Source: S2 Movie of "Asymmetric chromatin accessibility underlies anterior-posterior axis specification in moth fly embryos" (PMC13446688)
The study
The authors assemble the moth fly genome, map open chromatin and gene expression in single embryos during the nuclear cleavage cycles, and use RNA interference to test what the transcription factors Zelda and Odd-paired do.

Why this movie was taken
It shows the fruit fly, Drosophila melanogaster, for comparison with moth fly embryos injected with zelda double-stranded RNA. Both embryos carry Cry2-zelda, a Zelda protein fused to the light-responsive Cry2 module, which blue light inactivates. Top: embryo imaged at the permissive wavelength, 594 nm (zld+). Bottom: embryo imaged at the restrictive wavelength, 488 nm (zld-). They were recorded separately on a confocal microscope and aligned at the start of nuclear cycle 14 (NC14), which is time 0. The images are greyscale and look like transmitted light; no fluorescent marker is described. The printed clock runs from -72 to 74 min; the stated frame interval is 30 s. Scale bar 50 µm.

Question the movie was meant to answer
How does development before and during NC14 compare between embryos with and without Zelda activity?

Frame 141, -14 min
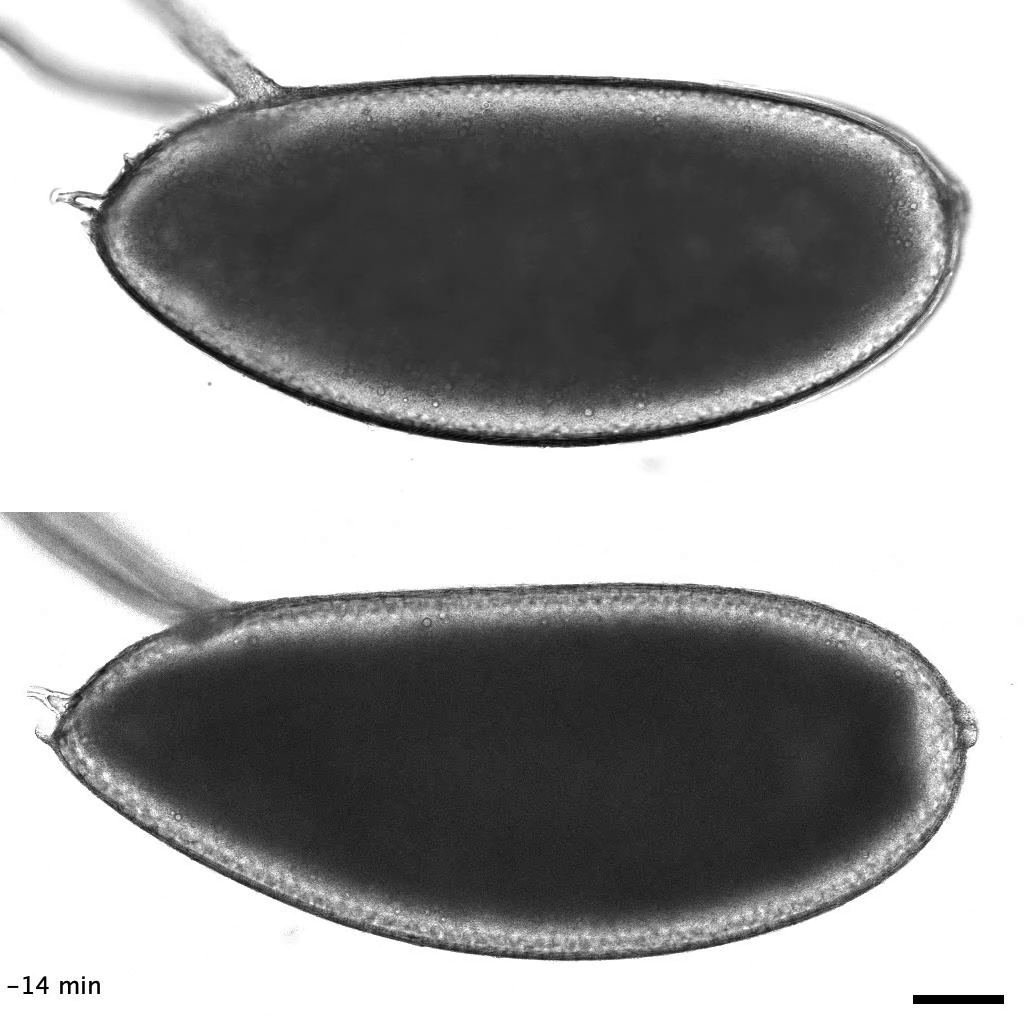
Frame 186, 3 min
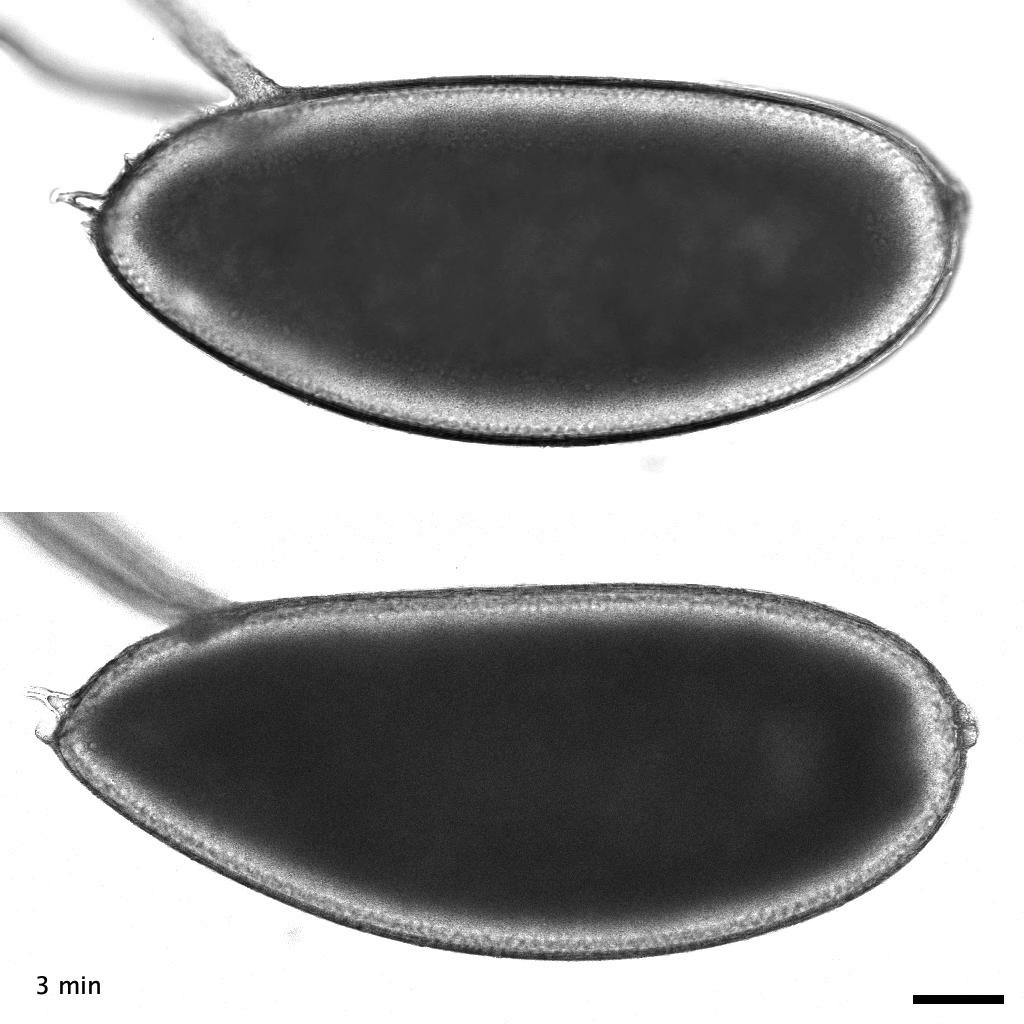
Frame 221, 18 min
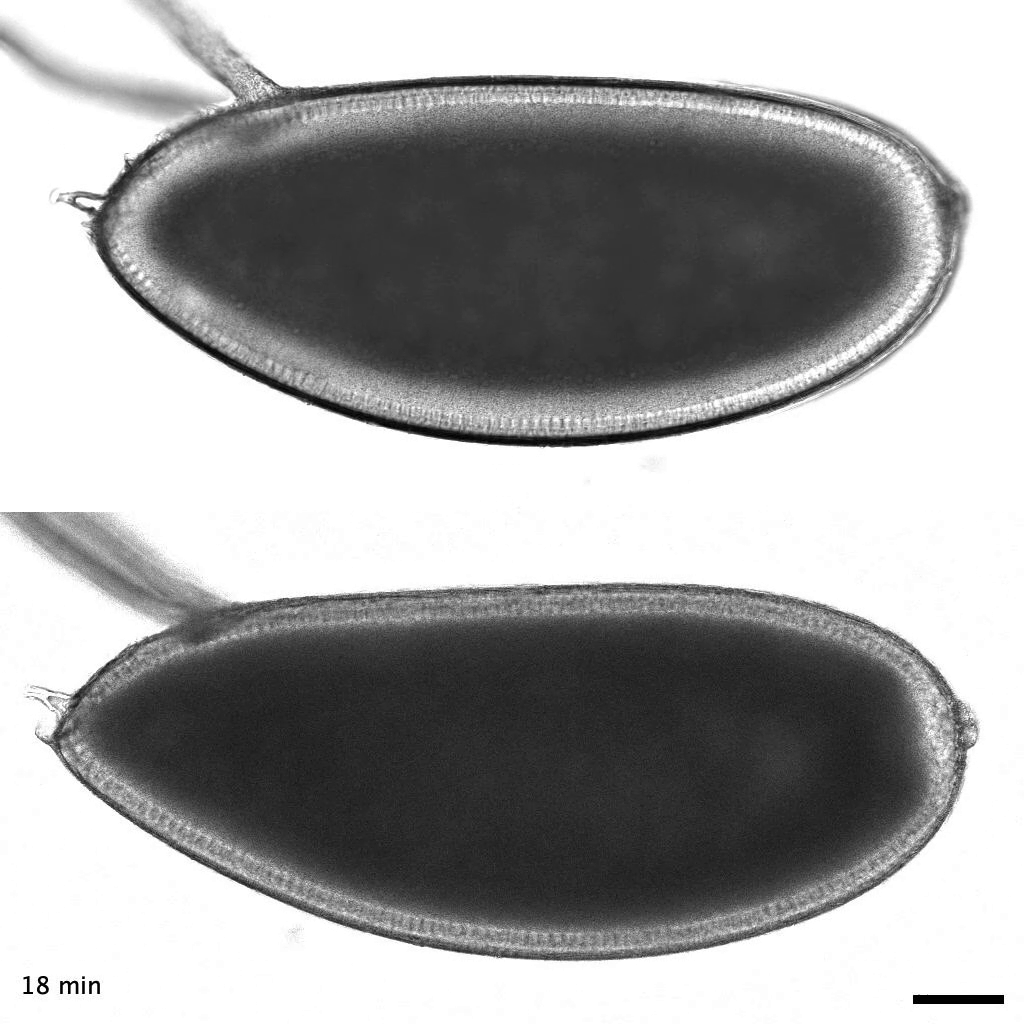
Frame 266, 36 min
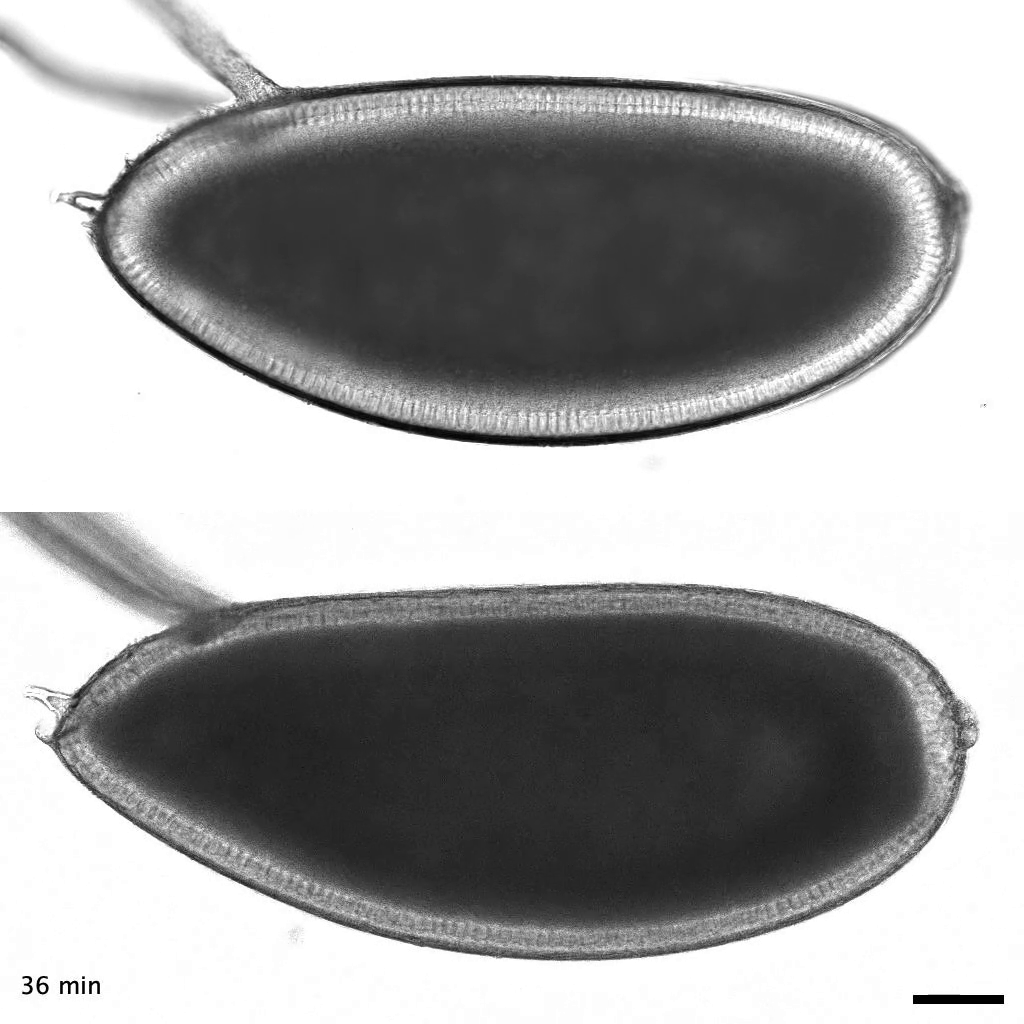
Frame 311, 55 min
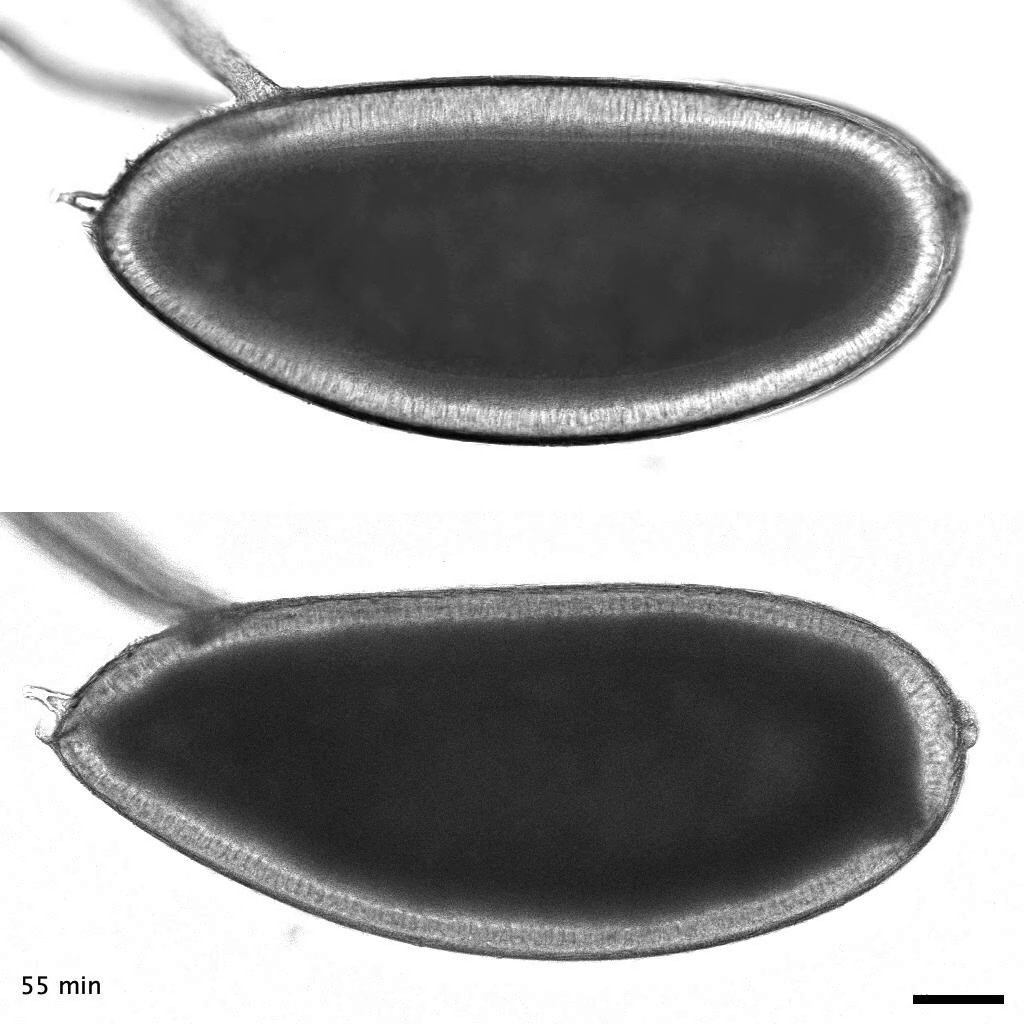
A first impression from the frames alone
Basal cytoplasm keeps clearing in zld+ but starts and then dims in zld-, before the furrow-front difference becomes large. Frames: at -28 min the clear layer is similar in both embryos (about 18-19 µm in my notes). From 3 to 18 min the zld+ layer becomes brighter and wider, to about 27 µm ventrally. The zld- layer has a bright inner rim at 3-7 min, which thins and turns grey by about 15-28 min. The zld+ furrow front is then only 3-4 µm deep, so slow ingression cannot directly explain the difference. Established: in Drosophila, lipid droplets move inward early in NC14 and make the periphery transparent, and this needs the zygotic regulator Halo. Inference: zld- may lack Halo or a similar early product, so droplets are not held inward and the layer clouds again. Yolk clearing would then be an earlier live readout of failed genome activation than cellularisation. The two wavelengths scatter differently, but a fixed optical offset does not easily explain a rim that appears and then fades within one embryo.

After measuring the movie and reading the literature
Without Zelda, fly embryo cytoplasm clears only briefly
In the single fruit fly embryo filmed under Zelda-inactivating light, the cytoplasm beneath the nuclei brightened for about six minutes at the start of cycle 14 and then darkened again, while in the single embryo with active Zelda it stayed clear.

What cannot be tested comes first. The film holds one embryo per condition, at different wavelengths, with no blue-lit embryo lacking Cry2-zelda, no droplet marker and no halo measurement. The paper's other movie is a different species and cannot stand in.

The question is whether the pale layer between nuclei and yolk starts to clear without Zelda and then darkens. In this embryo it does. I followed brightness 18-26 µm below the egg edge in seven windows on each side. At 28-32 min the embryo with Zelda keeps at least 91% of its early cycle 14 peak in 14 of 14 windows; the embryo without keeps 35-79% in 14 of 14. Correcting for movement changes nothing, and yolk brightness is steady. The dorsal furrow in the Zelda-positive embryo is only 4-5.5 µm deep through 28 min, so the layers part before fast ingression.

The first reader saw a cycle 14 programme that begins and is lost. A simpler reading is that the early brightening is the pulse that follows each late cleavage mitosis. The Zelda-negative peak is 0.86-1.09 times its cycle 13 peak in all 14 windows. On this view the hold is missing, not the start.

Several measurements go against a neat version. Dorsally, the Zelda-positive peak is also only 1.04-1.25 times its cycle 13 peak. The Zelda-negative dorsal side darkens below its mitotic trough in 7 of 7 windows, which the end of a pulse would not predict, and its ventral side clears again late in 7 of 7. The cortex dims too, and the egg rim brightens for reasons I cannot explain.

Mechanism is inference. Lipid droplets make cytoplasm opaque and move basally in early cycle 14; without Halo they gather under the nuclei. That fits the dark layer, but I found no accessible evidence that halo depends on Zelda. Blue-light damage independent of Zelda remains possible, although earlier cycles look ordinary.

The source paper already states the main point: its legend says loss of zelda impairs cytoplasmic clearing and that this embryo 'retains dark cytoplasm' under the nuclei. Fig 3, Fig 4, Table 3 and three supplements add nothing on it. Loss of fast furrow ingression in zelda mutants is also published. What is left is the time course, a modest refinement in one embryo. Several embryos, 594 nm imaging after a blue pulse, blue-lit controls and a droplet dye would decide it.

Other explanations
1. Clearing programme starts and is reversed by outward or stalled droplets, as the first reader proposed (about 25% as an alternative to the pulse). For: dorsal brightness falls below the mitotic trough in 7 of 7 windows. Against: the early peak is no higher than in NC13.
2. Blue-light damage independent of Zelda (about 20% as root cause). For: continuous 488 nm, no light control. Against: earlier cycles look ordinary, and NC13 lasts about 20 min by trough spacing against 21 min in the paper's Table 3.
3. Optics, drift or focus (about 5% for the fade). For: lower contrast at 488 nm, rim brightening, slow appendage drift. Against: constant yolk, edge-corrected result unchanged, opposite late ventral change.
4. Egg-to-egg or orientation variation (about 15% for attributing the difference to Zelda). For: n = 1 each and strong dorsal-ventral differences. Against: both sides agree in sign.
5. Slow furrow as cause: unlikely; dorsal zld+ front only 4-5.5 µm deep when the layers part.

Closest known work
Nearest opened: PMC13446688 (source, passages): same embryo, impaired clearing stated; no time course.
PMC3051913 (passages): transmitted-light clearing reflects inward droplet transport; halo mutants keep droplets under the nuclei. Same appearance, different cause; no transient pulse in those passages.
PMC2582182 (passages): no net droplet transport in cycles 11-13, basal movement in early NC14; BicD mutants clear normally but fail to recloud.
PMC5786337 (passages): zelda mutants lose rapid furrow ingression; clearing not described in those passages; halo named only as a deficiency phenotype for scoring.
PMC8079149 (passages): Zld-CRY2 affects early transcripts; nothing on clearing there.
PMC10449164 (passages): names Halo as a droplet transport regulator.
PMC5752043, PMC3102735, PMC4358338, PMC7608951 (keyword checks): nothing relevant.
Left as new: only the time course, a brief rise and then a fall. The original Halo and Cry2-zelda papers did not appear in the searches and were not read.

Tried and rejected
'Only zld+ exceeds its NC13 height' was my earlier reading; narrowed because it holds ventrally but overlaps dorsally. A pure pulse model: weakened by the dorsal overshoot below trough. Registration jump as cause: tested by per-frame edge correction, no effect. Absolute brightness between embryos: not used, wavelengths differ. Edge depth as readout: moves only about 2 µm. Ventral furrow trace: failed. Clogmia movie as replicate: rejected. Literature searches for zelda with clearing or halo found no such paper; a title and abstract search is weak evidence of absence.

